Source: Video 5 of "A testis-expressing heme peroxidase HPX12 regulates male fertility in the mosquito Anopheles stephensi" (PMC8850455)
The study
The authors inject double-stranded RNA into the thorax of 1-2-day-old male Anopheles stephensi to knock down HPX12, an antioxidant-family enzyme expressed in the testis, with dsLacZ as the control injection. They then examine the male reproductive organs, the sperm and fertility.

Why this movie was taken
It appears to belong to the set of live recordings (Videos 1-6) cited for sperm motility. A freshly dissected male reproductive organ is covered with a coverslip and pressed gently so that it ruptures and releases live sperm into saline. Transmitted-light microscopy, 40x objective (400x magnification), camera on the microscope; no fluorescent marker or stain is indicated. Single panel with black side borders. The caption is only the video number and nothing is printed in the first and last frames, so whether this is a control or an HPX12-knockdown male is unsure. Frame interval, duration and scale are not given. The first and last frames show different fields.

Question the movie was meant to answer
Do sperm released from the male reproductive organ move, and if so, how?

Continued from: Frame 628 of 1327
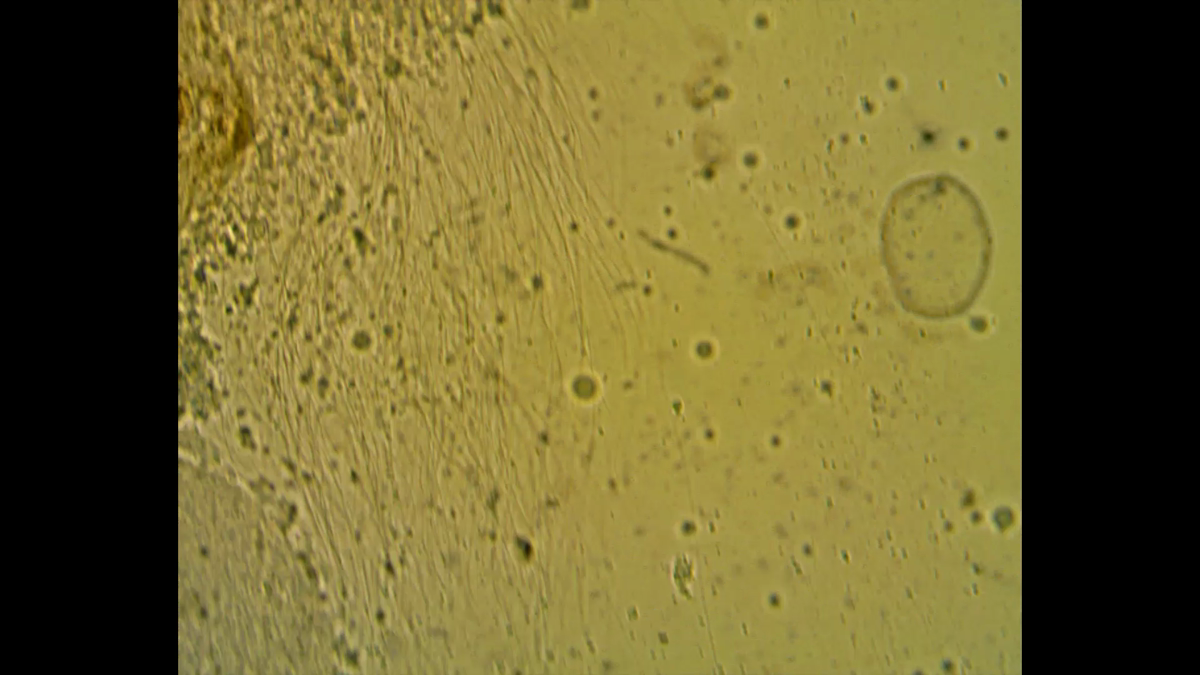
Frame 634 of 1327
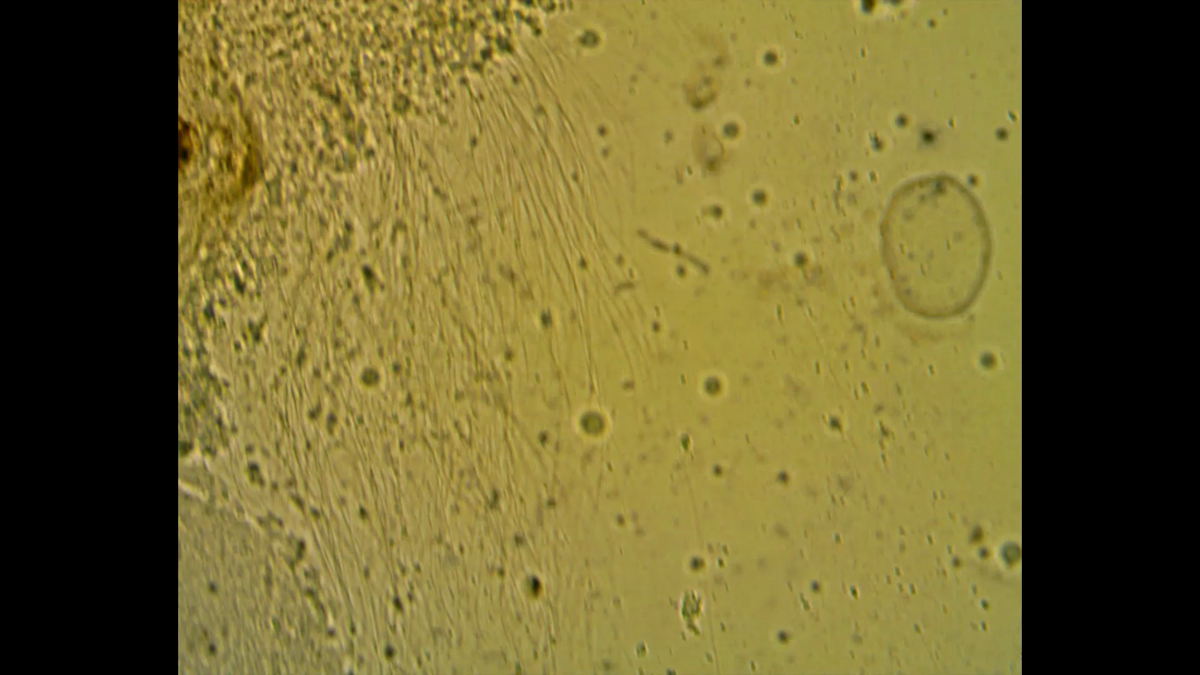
The sperm are carried with the stage again: the sheaf, torn tissue and free droplets move together by almost the same distance, mostly along the sheaf, so the operator seems to be moving the slide in steps. Both ends of the interval are blurred, so bending cannot be judged. The outer tails of the sheaf keep their spacing and gentle, nearly parallel bends as they are carried, with none sliding past its neighbours. That fits outer axonemes at rest, held loosely by each other, the tissue or the glass.

The move brings a darker core of the amber mass into view, which supports it being densely pigmented or thick tissue, still unidentified. The small brownish smudges and a short curved fragment beside the sheaf stay put with the rod and ring, so they are probably dirt in the light path rather than tissue or sperm. Why most sperm are quiet remains open.

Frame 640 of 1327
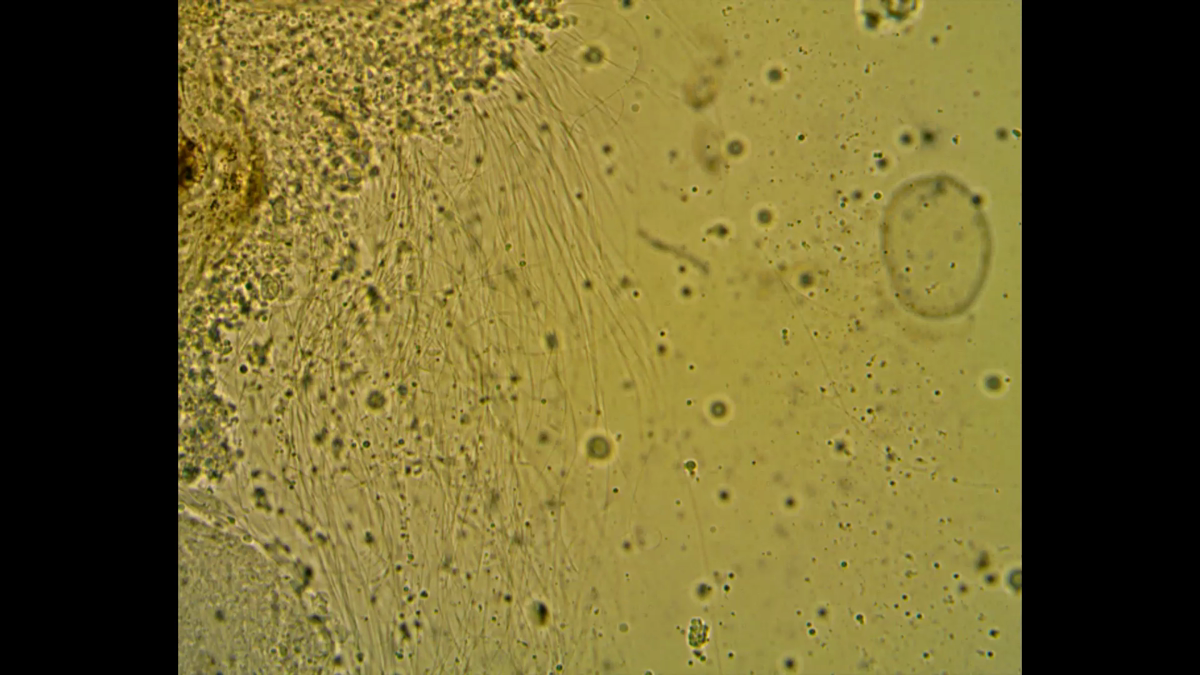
The sperm come out of this stage movement in the same arrangement. The droplets, torn tissue and sheaf are carried a short distance together, roughly along the sheaf, and none of the outer tails advances against its neighbours. As the blur clears, the criss-crossing single tails reappear across the sheaf, which confirms that they had been smeared out and had not straightened or rejoined it. A wide, smooth loop is also visible where the sheaf meets the tissue, and a long single thread runs through open saline; both look like slack flagella, although one sharp moment cannot rule out beating there or in the inner sheaf.

The torn tissue now resolves into packed round granules and a few larger rounded bodies, perhaps cells or secretory droplets. Beside it lies a finer-grained mass with a smooth border, possibly an unruptured lobe of the tract.

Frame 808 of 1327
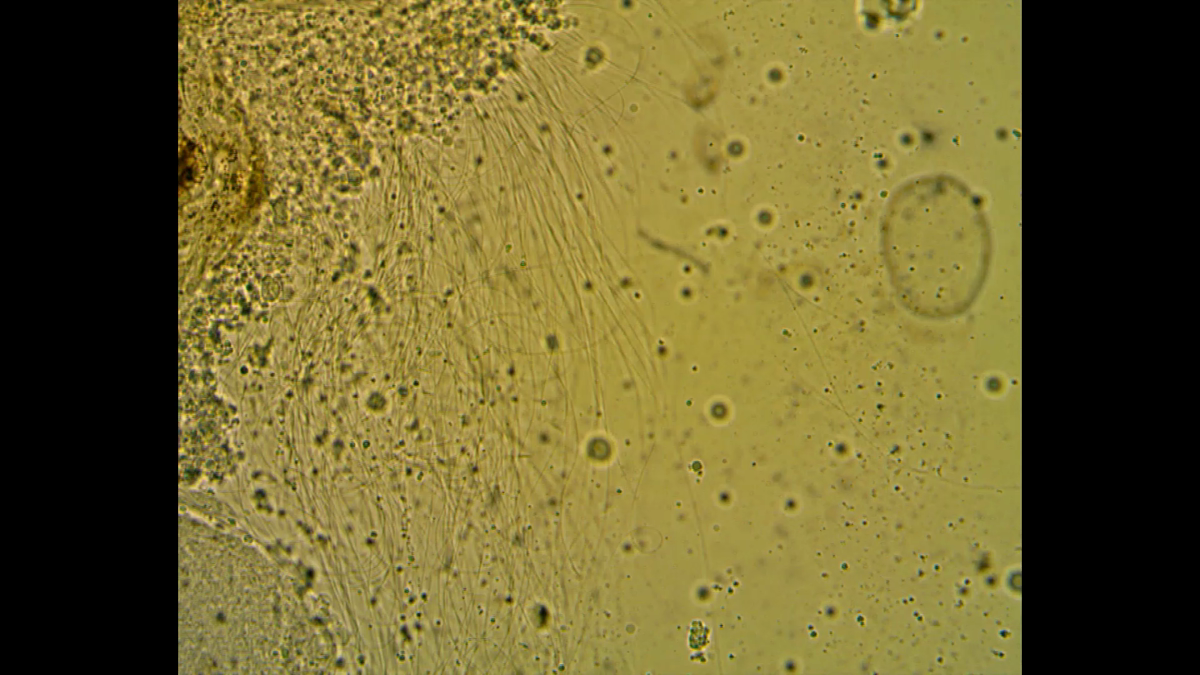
One or more sperm in the inner part of the sheaf are bending actively. With the stage nearly still, a thin flagellum beside the torn tissue reshapes in image after image: its curve swings from side to side, forms an S-shape and then arcs, and its neighbours are nudged. Tails only a short way across the sheaf stay almost unchanged, so focus or drift cannot explain it. Dynein-driven bending is the likeliest cause. The sperm gains little ground, probably because it is hemmed in by parallel tails.

The rest of the field is quiet. The wide loop where the sheaf meets the torn tissue keeps its curve, and the long thread in open saline holds its course, as slack flagella would. At least one axoneme is therefore alive and powered in the same saline, which makes a general failure of the medium an unlikely reason for the others' stillness; missing activation, damage or sticking could differ from sperm to sperm.

Fine granules far from the sheaf drift slowly away from the tissue with jostling on top, so the saline is fluid and gently flowing. The tissue edge shows no obvious new release of sperm.

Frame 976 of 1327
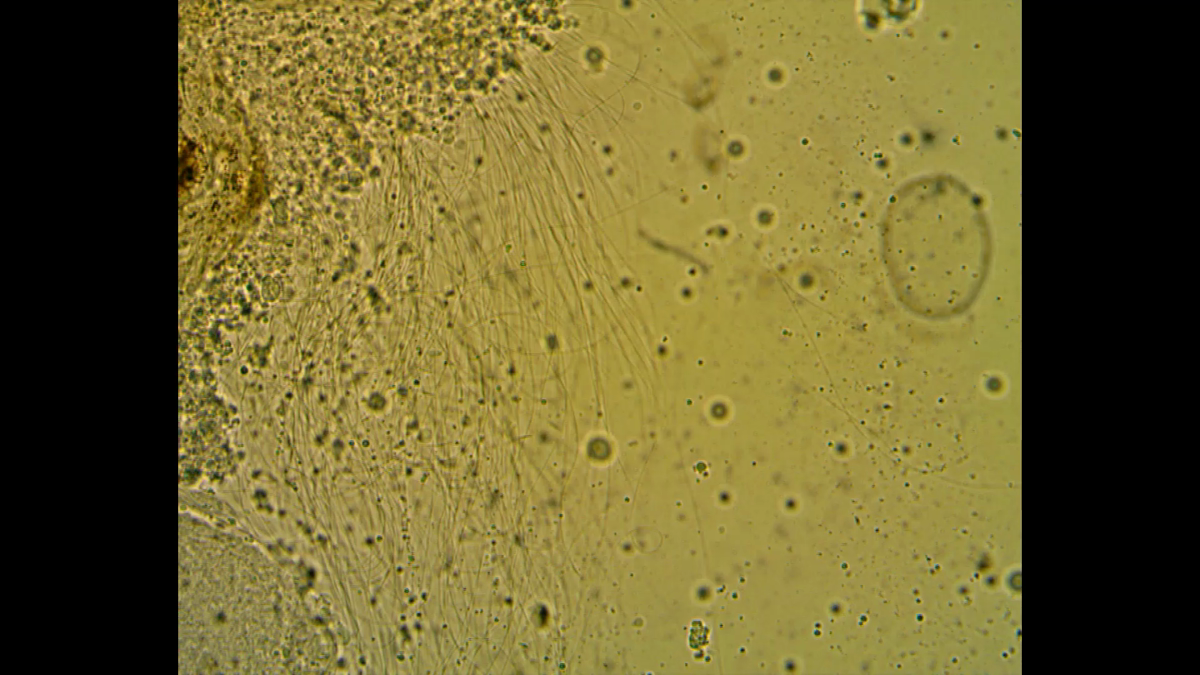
A sperm swims or pushes sideways out of the sheaf, the clearest motility so far. The writhing near the torn tissue continues; then, around frames 868-898, a single flagellum threads across the parallel tails, its tip advancing toward open saline by about three large-droplet widths, while outer tails shift as it passes. By about frame 910 it projects beyond the sheaf as a thin, gently curved thread, and the writhing at its starting place dies away.

No stage or focus change accompanies this, and the free droplets hold their places, so carriage by flow is unlikely. A beating flagellum that frees itself from its neighbours fits best. It then stops advancing clearly, perhaps snagged, stuck or out of energy; which end leads is not visible.

Most other tails, including the wide loop and the long isolated thread, keep their courses. Fine granules far from the sheaf continue to drift away from the tissue together, which reflects slow bulk flow rather than stirring by a tail. Axonemes in this preparation can therefore bend, but only a small minority do so visibly, and this still does not identify the treatment.

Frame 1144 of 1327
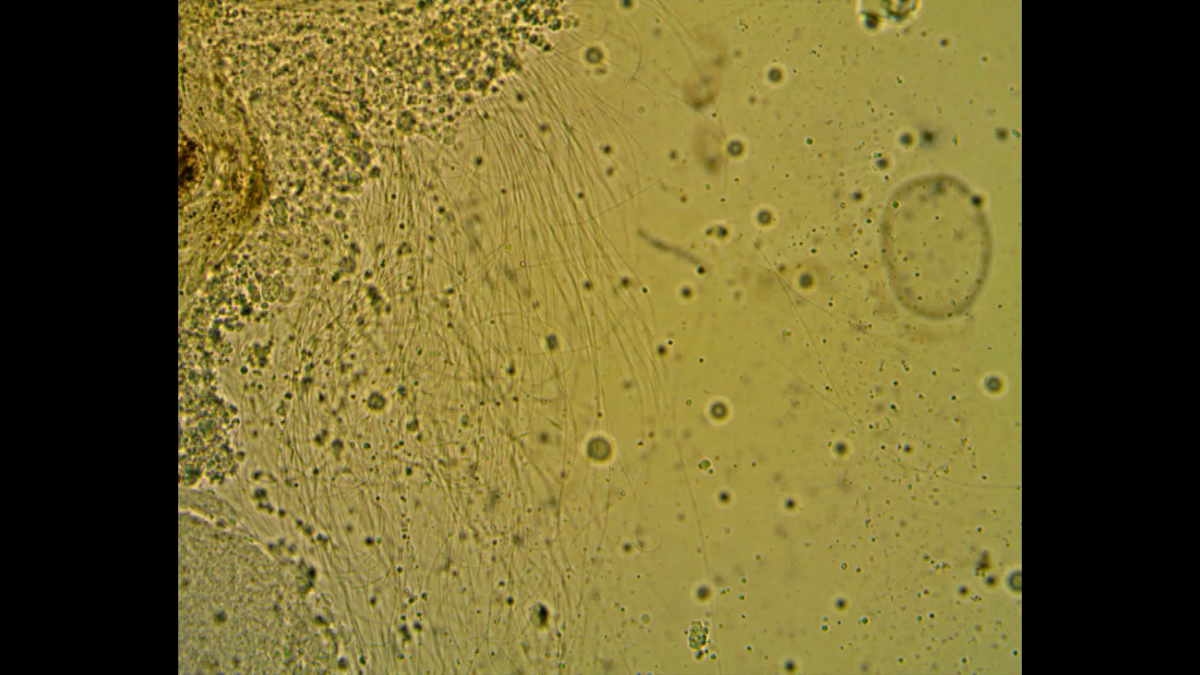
The sperm that emerged from the sheaf stays projecting into the saline, and its free part changes curvature slowly, from nearly straight to a gentle arc. It does not travel farther in any clear way, and the place where it had been writhing is now as still as the rest of the sheaf. Weak residual bending or passive flexing in slow flow could each explain its sway; if it is free of the glass along this part, sticking there is unlikely.

The other outer tails hold their positions, and the wide loop keeps its curve. Some tails become easier to trace while the small loop fades, which fits the slight focus change late in the interval rather than outward movement. One thread lower in the sheaf, toward the smooth-bordered mass, keeps flexing slightly, so a second weakly active or loosely held flagellum is possible.

Fine granules keep drifting slowly away from the tissue, so the fluid is not still. Missing activation, lost ATP, sticking and damage remain open for the quiet majority; for the sperm that moved and then stalled, exhaustion or snagging is also possible.

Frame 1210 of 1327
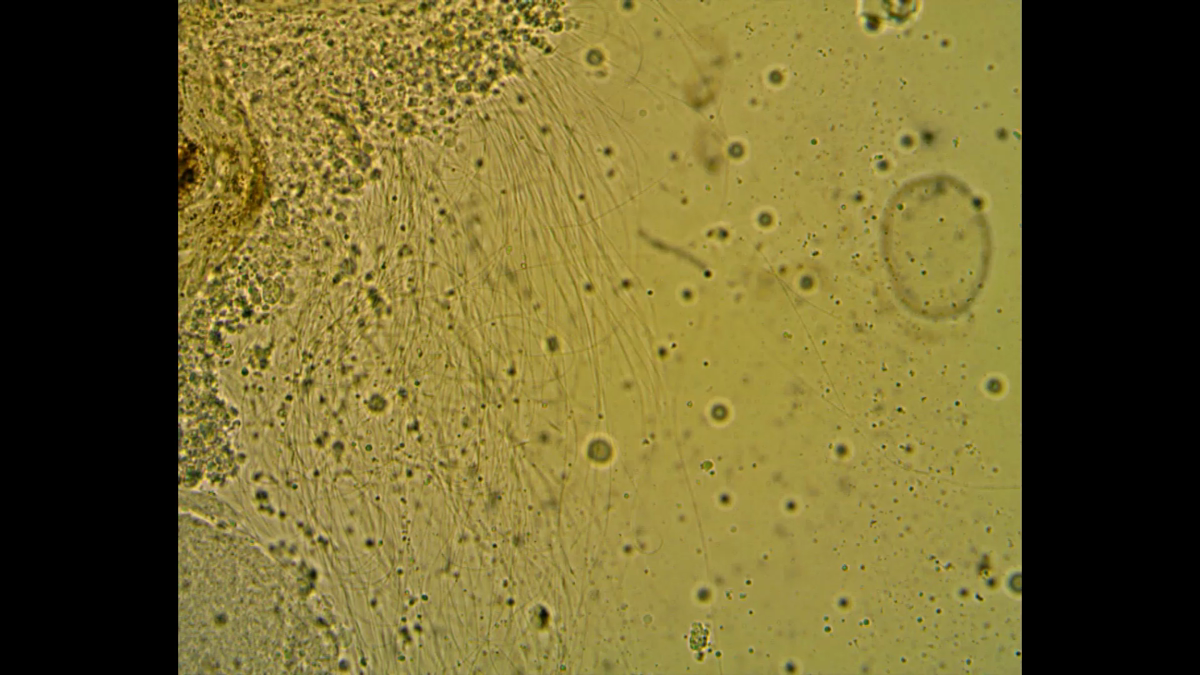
The sperm stay nearly quiescent through another interval without a large stage movement. Tails emerging from the torn tissue keep their fan-like order, the thread that emerged earlier still projects beyond the sheaf, and the long isolated thread holds nearly the same shallow bends in open saline. No bend visibly travels along a flagellum and no sperm advances past its neighbours. The tissue and larger droplets shift together by a barely measurable amount while the ring stays fixed, so this is probably slight slide drift.

The finest granules far from the sheaf again drift away from the tissue, most of them together, with jostling on top, while the larger droplets keep their spacing. Slow flow with Brownian motion explains this without stirring by a tail.

The earlier activity has thus not resumed. A sperm that bent and moved, then stopped, could have snagged, stuck or run down its ATP; for those that never moved, missing activation, damage and sticking also remain possible.

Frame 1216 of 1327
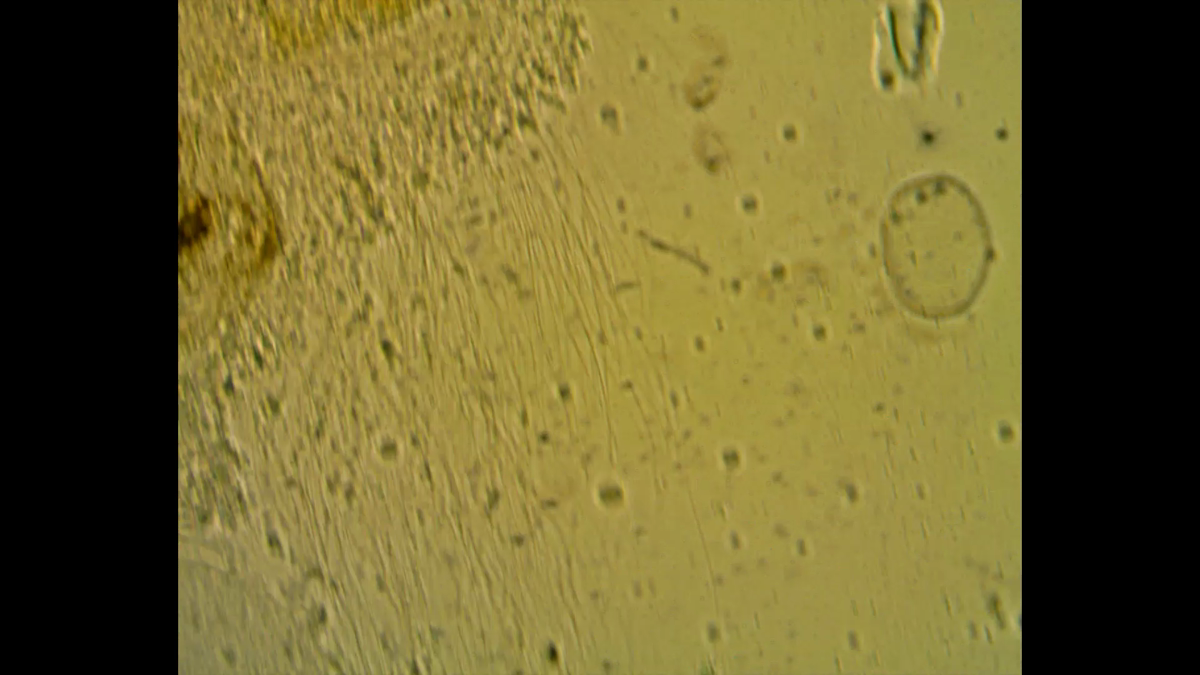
The sperm are carried along as the operator moves the stage again, with no visible movement of their own. The sheaf, torn tissue and free droplets all travel together by about the same distance, mostly along the sheaf, and no tail advances past the droplets beside it. As in the earlier moves, blur hides the crossing tails and the long isolated thread, so the straighter sheaf is not a sign of sperm re-bundling, and these moments cannot test for beating.

The outer tails keep their spacing and their place along the tissue edge, consistent with passive flagella carried with their surroundings. A second amber area enters view beyond the granular tissue, so pigmented material is not confined to the first mass; sheath or fat body remains a guess. The short curved fragment stays fixed while everything else moves, which supports its being dirt in the light path.

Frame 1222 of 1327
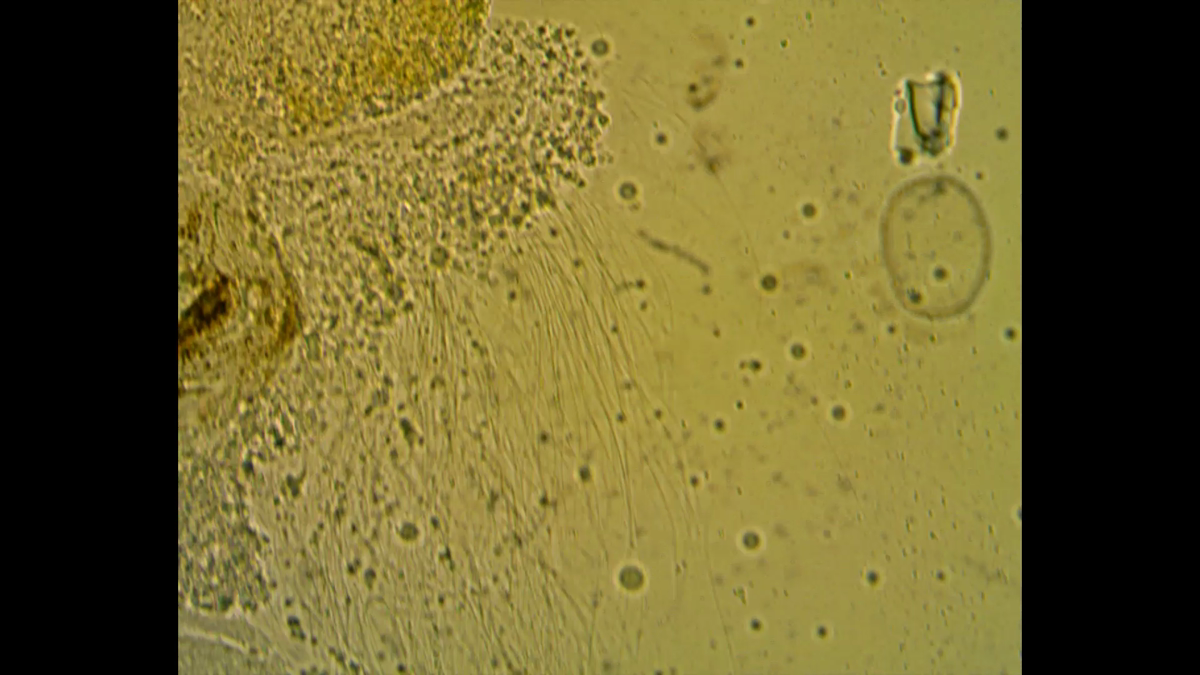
The sperm slow with the stage, their fan intact. Tails, torn tissue, droplets and an angular refractile fragment in the saline are carried the same way by nearly equal distances. The blur is clearing, though the finest granules are still slightly streaked, and the outer tails regain smooth, shallow curves, with none sliding past its neighbours. One such view cannot exclude beating, but the shapes match the slack flagella seen earlier.

The newly exposed side shows where many of these sperm lead. Their tails draw together at the edge of the granular tissue and spread into open saline, so they were probably pushed out along this edge by the rupture and remain partly held there. The second amber area belongs to a large, finely granular mass with a smooth border, possibly a lobe with its wall intact. The coarser granules lie outside that border, and could be spilled gland secretion or testis cells. The cause of most sperm's stillness remains open.

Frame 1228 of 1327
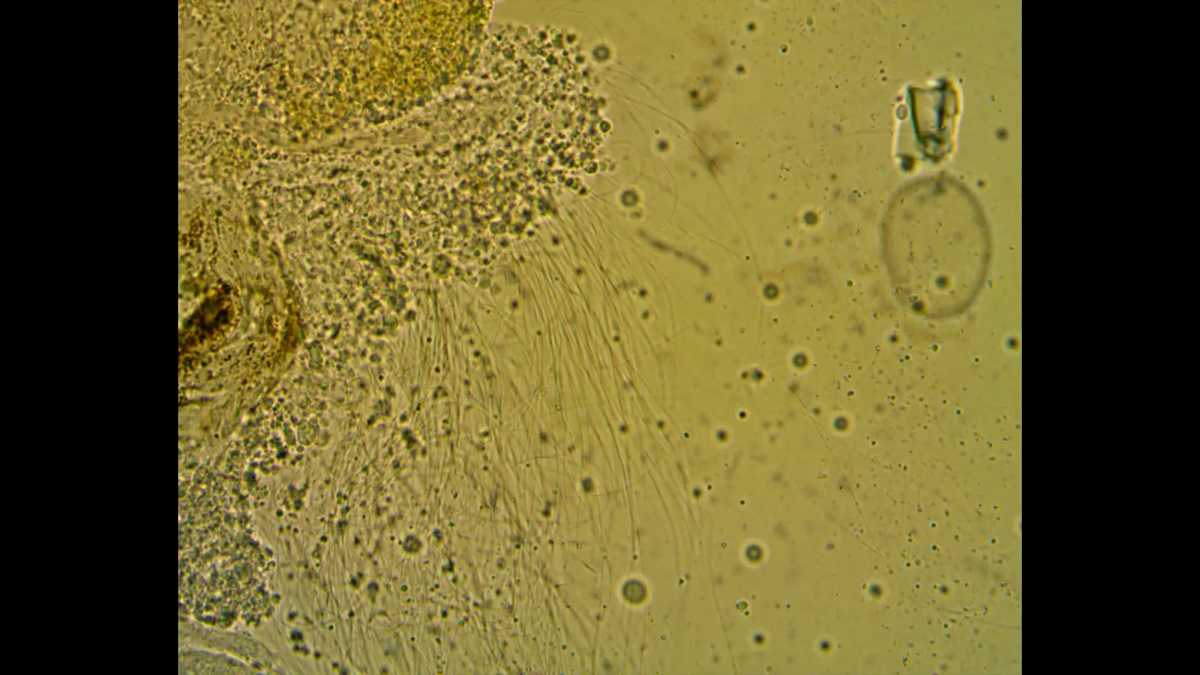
The sperm settle after this stage movement with no visible swimming. Tails, tissue, droplets and the angular fragment still creep together by a small, nearly equal distance. As blur clears, single tails crossing the sheaf become traceable again, their smooth, shallow bends consistent with slack axonemes, although this short interval is a weak test for beating.

The sharper view shows that sperm are not confined to the sheaf. Fine threads also arc from the far tip of the granular tissue into open saline, and another long thread lies well beyond it, so sperm probably escaped at several places along the torn edge, or were spread there by the pressure.

The tissue resolves into packed round bodies of mixed size, including a larger granular one near the edge that may be a cell. Immature germ cells or secretory globules are both possible. Nothing here identifies the male's treatment.

